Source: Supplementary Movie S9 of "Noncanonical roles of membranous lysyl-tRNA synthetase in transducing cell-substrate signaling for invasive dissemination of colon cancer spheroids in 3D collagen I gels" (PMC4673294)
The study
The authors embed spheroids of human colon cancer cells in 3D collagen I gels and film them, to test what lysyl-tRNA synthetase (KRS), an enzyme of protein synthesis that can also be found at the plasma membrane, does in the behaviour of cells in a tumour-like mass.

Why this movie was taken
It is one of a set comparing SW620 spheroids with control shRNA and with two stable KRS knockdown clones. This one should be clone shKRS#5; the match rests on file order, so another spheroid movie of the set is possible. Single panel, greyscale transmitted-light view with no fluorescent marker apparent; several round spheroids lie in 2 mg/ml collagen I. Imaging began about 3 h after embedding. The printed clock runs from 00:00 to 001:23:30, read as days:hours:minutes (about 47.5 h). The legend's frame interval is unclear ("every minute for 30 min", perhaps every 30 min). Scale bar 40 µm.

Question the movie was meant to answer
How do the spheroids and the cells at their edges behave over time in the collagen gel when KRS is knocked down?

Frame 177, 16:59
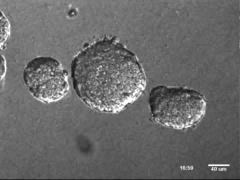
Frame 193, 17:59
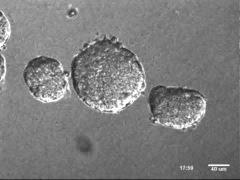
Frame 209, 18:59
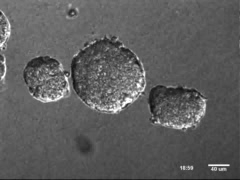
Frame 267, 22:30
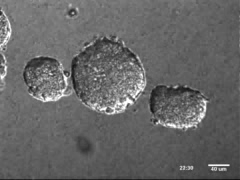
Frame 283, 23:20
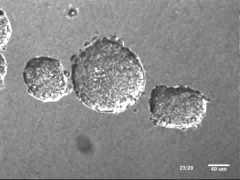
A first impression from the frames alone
A single thin protrusion fails, re-forms at the same corner, then stalls for many hours. Seen: the corner draws out near 17 h and has a fine line ahead of it by about 23.5 h. It shortens to a stub by about 26.5 h and extends again from the same corner by about 30 h. From then to 47.5 h it keeps its base while its tip bends, swells, looks split and slims. No cell body follows. Established: collagen invasion needs protrusion plus adhesion, traction and loosened junctions. Inference: return to one site suggests either one persistent leader-like cell or a collagen track left by the first attempt. A tip that remodels on a fixed base suggests protrusion without productive traction, which would place the KRS-loss defect after protrusion rather than at it. A fibre moving in and out of focus remains possible for the early, faint phase.

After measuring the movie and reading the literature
Two knockdown spheroids' arms withdraw, re-form, and fail
In two colon cancer cell clusters with reduced KRS enzyme (one in each of two clones), a thin arm pushed into the collagen, drew back, grew again from nearly the same spot and lasted about 15 hours without its cell leaving, whereas in the one control cluster measured four of six early arms were followed by a cell.

To leave a tumour-like mass a cell must push out an arm, anchor it, pull, and bring its body along. Here one knockdown spheroid does the first step twice and, on film, never the last. What cannot be tested comes first: these are transmitted-light movies at 2 um per pixel, so neither traction, adhesion nor cell identity is visible.

The event itself holds. A line draws out from about 19 h, reaches 6-10 um past the rim at 23-25 h, and is back within the rim at 29-31 h. A second line from the same corner crosses the tracker's threshold by 32 h, creeps out at about 1 um/h until about 41 h, then holds near 20 um to the end. Only the last 7 h is a real standstill. The early phase is near the tracker's false-positive range on another row and relies on the images. Field-wide focus and drift do not explain it. The split tip is not established.

It repeats in 1 of 1 other SW620 knockdown movie. In shKRS#2 one spheroid makes a stub, loses it, regrows a knobbed arm 4-6 um away, keeps it about 15 h and withdraws it. That speaks for a live projection, not a fibre.

The step to mechanism is weak. In the single control movie 4 of 6 early arms are followed by a cell and 2 are not; in knockdown 0 of 2 (p about 0.21, post hoc). Control waits were about 9 h, 3-5 h and, for one arm, 12-15 h, the last close to the knockdown arms. One control arm was withdrawn and new arms appeared about 20 um away. Knockdown fields also look poorer in arms and the arms shorter, so the defect cannot be placed solely after protrusion. One cell, two cells or a guiding track all remain open; the changed direction argues against simple track reuse.

The paper shows these fields in Fig. 1B, scores dissemination (21/33, 1/14, 1/13), calls knockdown spheroids static, finds less active ERK and paxillin in both SW620 clones (Fig. 2B), rescues dissemination with ERK or paxillin in HCT116 (Fig. 5E), and already proposes insufficient contractility. It does not describe the arms in what I read. The nearest opened paper, PMC10605924, reports spheroid arms that retract and are followed by new ones, and need integrin and myosin to move the body. What is left is a narrow case: same-site re-extension without exit in two knockdown spheroids. Counting arms followed by a body across all the paper's spheroids would decide whether it matters.

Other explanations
1. One persistent leader-like cell (about 45%). For: bases within a cell diameter in both clones. Against: no cell label; in main a second dark lump lies just above the base at frames 391-415.
2. A collagen track or softened spot guides a second attempt (about 25%). For: faint line ahead of the tip. Against: episode 1 points down-right, episode 2 horizontal then up; in the control re-protrusion was about 20 um off. Fibres not imaged.
3. Different neighbouring cells by chance (about 25%). For: low resolution, hours between episodes, sites picked because they matched.
4. Fibre or focus change (about 5% overall; about 20% for the faint early line). Against: slow creep, thickening tip, final withdrawal in shKRS#2, no field-wide loss of sharpness. Local tilt not excluded.
5. Stalling is not KRS-specific (about 50%). For: one control arm waited 12-15 h, near the roughly 15 h of both knockdown arms; another control arm withdrew. Against: the other measured control waits were about 9 h and 3-5 h, and those cells left.
6. Lower clone fitness or thinner arms out of the imaged plane: untested. Caspase-3 cleavage is not visible in Fig. 2B, against simple apoptosis.

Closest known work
Nearest: PMC10605924 (passages opened). Cancer spheroids in collagen send slim arms 30-100 um long at about 21-25 um/h that 'can also retract, followed by the protrusion of new cellular extensions', may bifurcate, and need integrin a2b1 and myosin II to pull the body out. Same: extension, retraction, renewed extension, arm separable from body movement. Differs: other cells, basement membrane, longer and much faster arms. Left as new: only re-extension from within 4-6 um (shKRS#2) or the same corner (main), then about 15 h without exit, in two SW620 KRS-knockdown spheroids.
PMC4673294 (source, opened): same movies, no-dissemination score and adhesion/contractility explanation; arm history not described.
PMC11053316 (passage opened): actin nucleation in making and lengthening invasive protrusions of colorectal spheroids; no same-site return in the passage read.
PMC3534040 (opening of abstract only): EMT cells extend microtubule-based protrusions in collagen.

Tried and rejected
Contiguous-threshold tip tracker jumped between rim and arm, replaced by a baseline-subtracted axis profile. Mis-cropped montage redone. Drift, brightness step and field defocus tested as causes of shortening and rejected. My earlier wording that control cells in general wait 12-15 h was too wide: that is one arm; others wait about 9 h and 3-5 h. The control tracker finds the exits that can be seen, so it is not blind, but on the right-hand axis its late rise mixes in neighbouring arms. The upper shKRS#2 nub is a rounded lump, not an arm. Split tip not accepted. The U0126 SW620 movie ends near 27.5 h, before the late episode, so absence there is uninformative.

